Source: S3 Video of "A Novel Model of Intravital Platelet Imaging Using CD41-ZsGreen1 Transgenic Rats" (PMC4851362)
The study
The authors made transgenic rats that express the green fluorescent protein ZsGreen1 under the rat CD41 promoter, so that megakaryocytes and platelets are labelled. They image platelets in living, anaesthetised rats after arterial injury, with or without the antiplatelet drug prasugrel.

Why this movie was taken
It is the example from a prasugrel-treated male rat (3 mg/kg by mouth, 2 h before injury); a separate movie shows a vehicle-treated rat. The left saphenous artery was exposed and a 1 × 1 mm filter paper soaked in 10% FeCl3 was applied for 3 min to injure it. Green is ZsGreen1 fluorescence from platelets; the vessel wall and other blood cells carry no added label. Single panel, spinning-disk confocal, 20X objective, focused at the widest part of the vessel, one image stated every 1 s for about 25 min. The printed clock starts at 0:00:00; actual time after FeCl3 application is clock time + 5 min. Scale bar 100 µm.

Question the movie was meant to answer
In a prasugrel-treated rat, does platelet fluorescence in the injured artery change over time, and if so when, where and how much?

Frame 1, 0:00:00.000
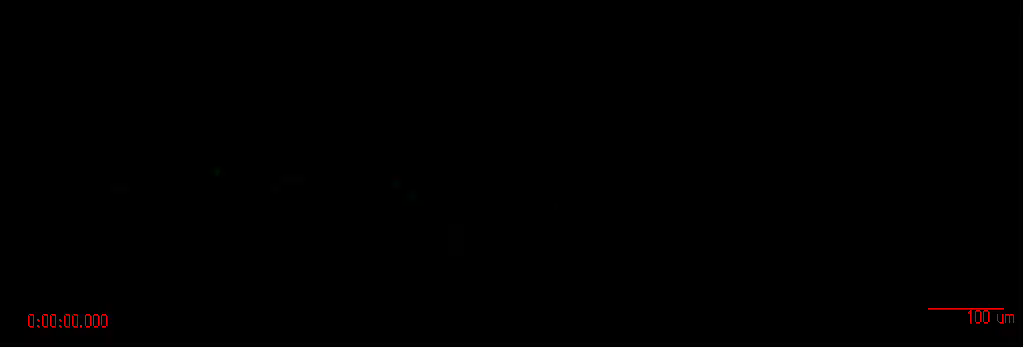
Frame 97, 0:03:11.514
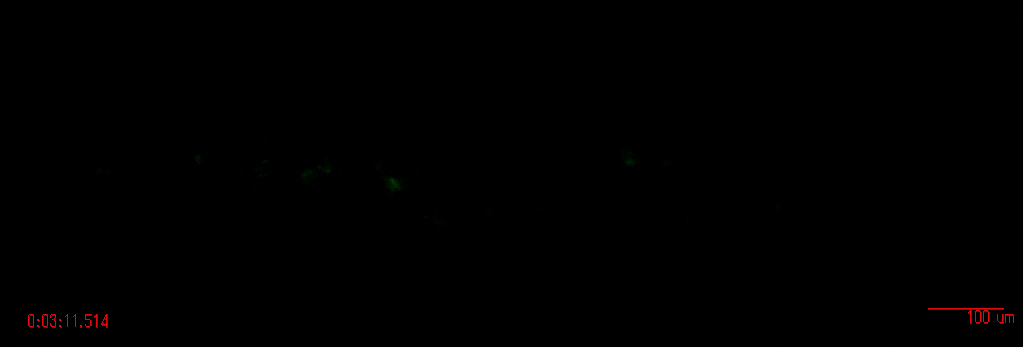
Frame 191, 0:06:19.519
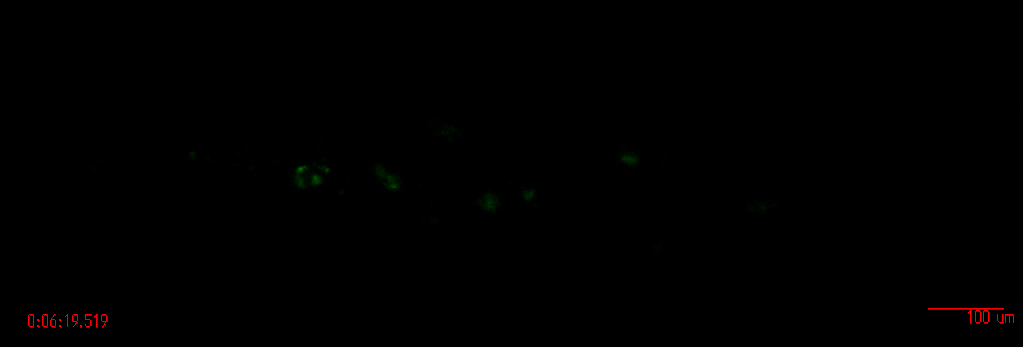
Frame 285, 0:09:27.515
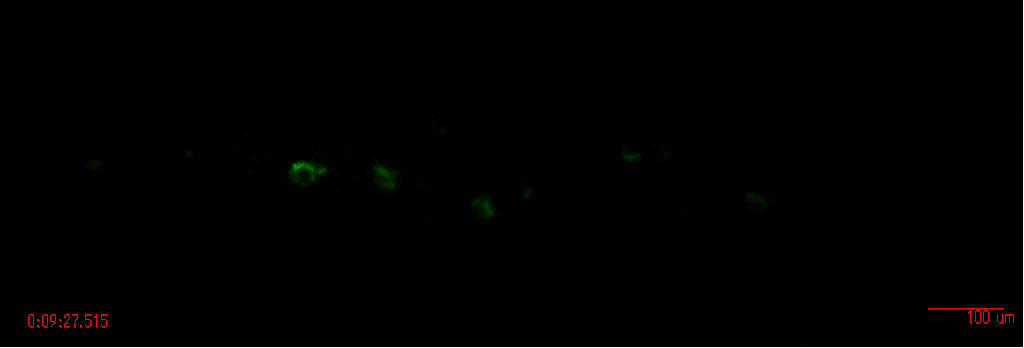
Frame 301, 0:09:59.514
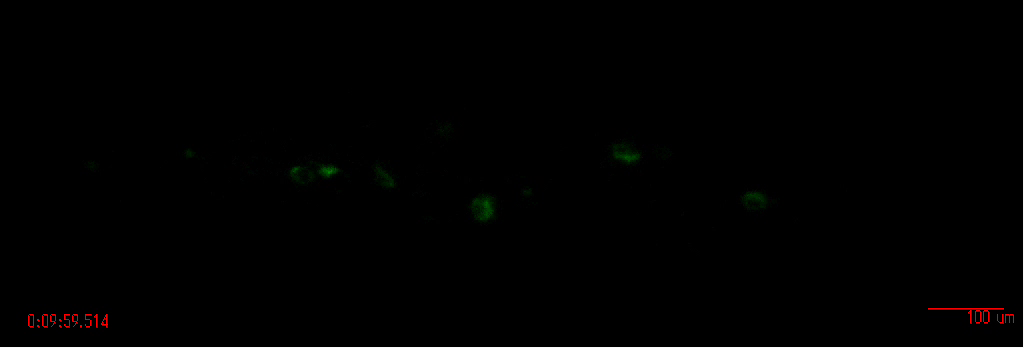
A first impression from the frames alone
Faint specks in the first 1.5-3 min already mark nearly all later deposit sites. Seen: after allowing for slow drift, faint specks at 0:39-3:31 sit where later deposits grow. These include the outermost cluster, the site that flares at 16:27, the spur, the elongated neighbour, the compact clusters in the middle, both members of the distant pair, and the neighbourhood of the most distant cluster. Some stay faint for many minutes first; the 16:27 site stays near background until about 15:40. Inference: the adhesive map may be fixed within about 6 min of FeCl3, and later growth would re-use latent footholds rather than create new ones. With P2Y12 blocked, footholds may remain visible as separate points instead of being buried in one thrombus. The notes describe re-use at single sites but not that the whole layout is set at the start.

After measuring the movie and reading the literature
Early specks lie near most later clots
In one injured rat artery under an antiplatelet drug, nine of twelve platelet clumps that grew later lie within about 13 micrometres of a speck seen in the first two and a half minutes, but only about five clearly grow out of their speck and four start elsewhere.

First, what is missing or went against the claim. No frames before injury and no second label exist, so nobody can show from this movie that the faintest specks are platelets or that they cause later growth. There is one prasugrel rat. In the vehicle rat, the thrombus kernels that can be judged independently are no closer to early specks than chance (3 of 8, 2.4 expected). And 4 of 13 later deposits start away from the early specks.

What remains is a moderate spatial bias. The specks themselves are genuine: the detector finds none outside the vessel band, split halves of the early frames agree on 19 of 21, and the specks drift with the tissue. Taking specks from frames 21-79 and correcting for drift, 9 of 12 deposits that switch on later lie within about 13 µm of one, where sliding the speck pattern along the artery gives 2.8. A thirteenth deposit is also near a speck but was already growing in the speck window. At about 8 µm, leaving out the sites used to measure drift, the overlap is 2 of 9 and not significant, and matching along the axis alone is weak. Near is therefore shown; same point is not shown in general.

At five sites the growth plainly begins at the speck. Compact cluster P stays a faint dot until about frame 180 and then swells. The site that flares at 16:27 rises from one of a small group of dots at about frame 460. Four further sites are unclear. The four exceptions are a middle cluster that grows from a newly arrived dot at frames 120-142 beside the unchanged old one, a hollow cluster on the edge of an existing deposit at about frame 404, a site away from the line at about frame 164, and the most distant cluster, which starts to one side of its specks. Thirteen of 23 specks have no later deposit nearby, and brightness predicts growth only weakly.

The likeliest account is ordinary: platelets adhere early at injured spots, some clumps grow, and the drug keeps them small and separate. A shared patch of injury without seeding is a serious rival. The authors already suggest non-P2Y12 initiation, small aggregates 3-8 min after FeCl3 are known in mice, and P2Y12-independent mural aggregates are known after laser injury. The paper has no site-by-site comparison in its text or in Figs 5 and 6. What is new is only that count, in one animal.

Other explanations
(1) Specks and deposits share a patchily injured strip without one seeding the other: about 27% as main account. For: x530, x522 and the distant cluster grow beside a persisting speck or deposit; at 6 px the non-landmark overlap is 2 of 9, p=0.17. Against: five sites grow from the speck.
(2) Fixed wall fluorescence for most specks: about 6%. For: no pre-injury frames; speck (687,220) stays near 0.7 grey for about 350 frames and then fades; fixed specks lie outside the lumen in uninjured S1. Against: other specks fluctuate, grow or vanish.
(3) Codec, drift or display artefact: under 2%. Frames before about 20 are blocky and were dropped; later specks pass background and split-half tests. Residual drift errors of a few pixels do limit the 6 px test.
(4) Focus change: not separately tested; single sites switch on beside unchanged neighbours, which argues against it.

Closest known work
Nearest: PMC8619398 (opened, passages): after laser injury in mice, a P2Y12 blocker leaves small mural platelet aggregates, and mural aggregate formation is described as independent of P2Y12. Same: persistent small clumps under P2Y12 block. Differs: laser injury, mouse, no early-to-late site comparison.
PMC5576334 (opened, passages): mouse FeCl3 carotid; adherent platelets and small aggregates at 3-8 min precede larger thrombi. Differs: no drug, no site test.
PMC2853564 (opened, passages): P2Y12 blockers give smaller, unstable thrombi. Differs: no site fate.
PMC7005007 (opened, passages): imaging review, adhesion then aggregation.
Left as new: only the site-by-site count in one prasugrel rat. The search saw openly licensed titles and abstracts only.

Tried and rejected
Tracking specks through growth was rejected because centroids jumped to neighbours. The peak at (333,159) was treated as regrowth, not a site. x638 was removed from the fair count because its growth starts within the speck window. My first statements that vehicle kernels repeat the pattern and that brightness has no predictive value were withdrawn: later kernels are at chance and brightness has a weak correlation. S1 was rejected as a matched control.

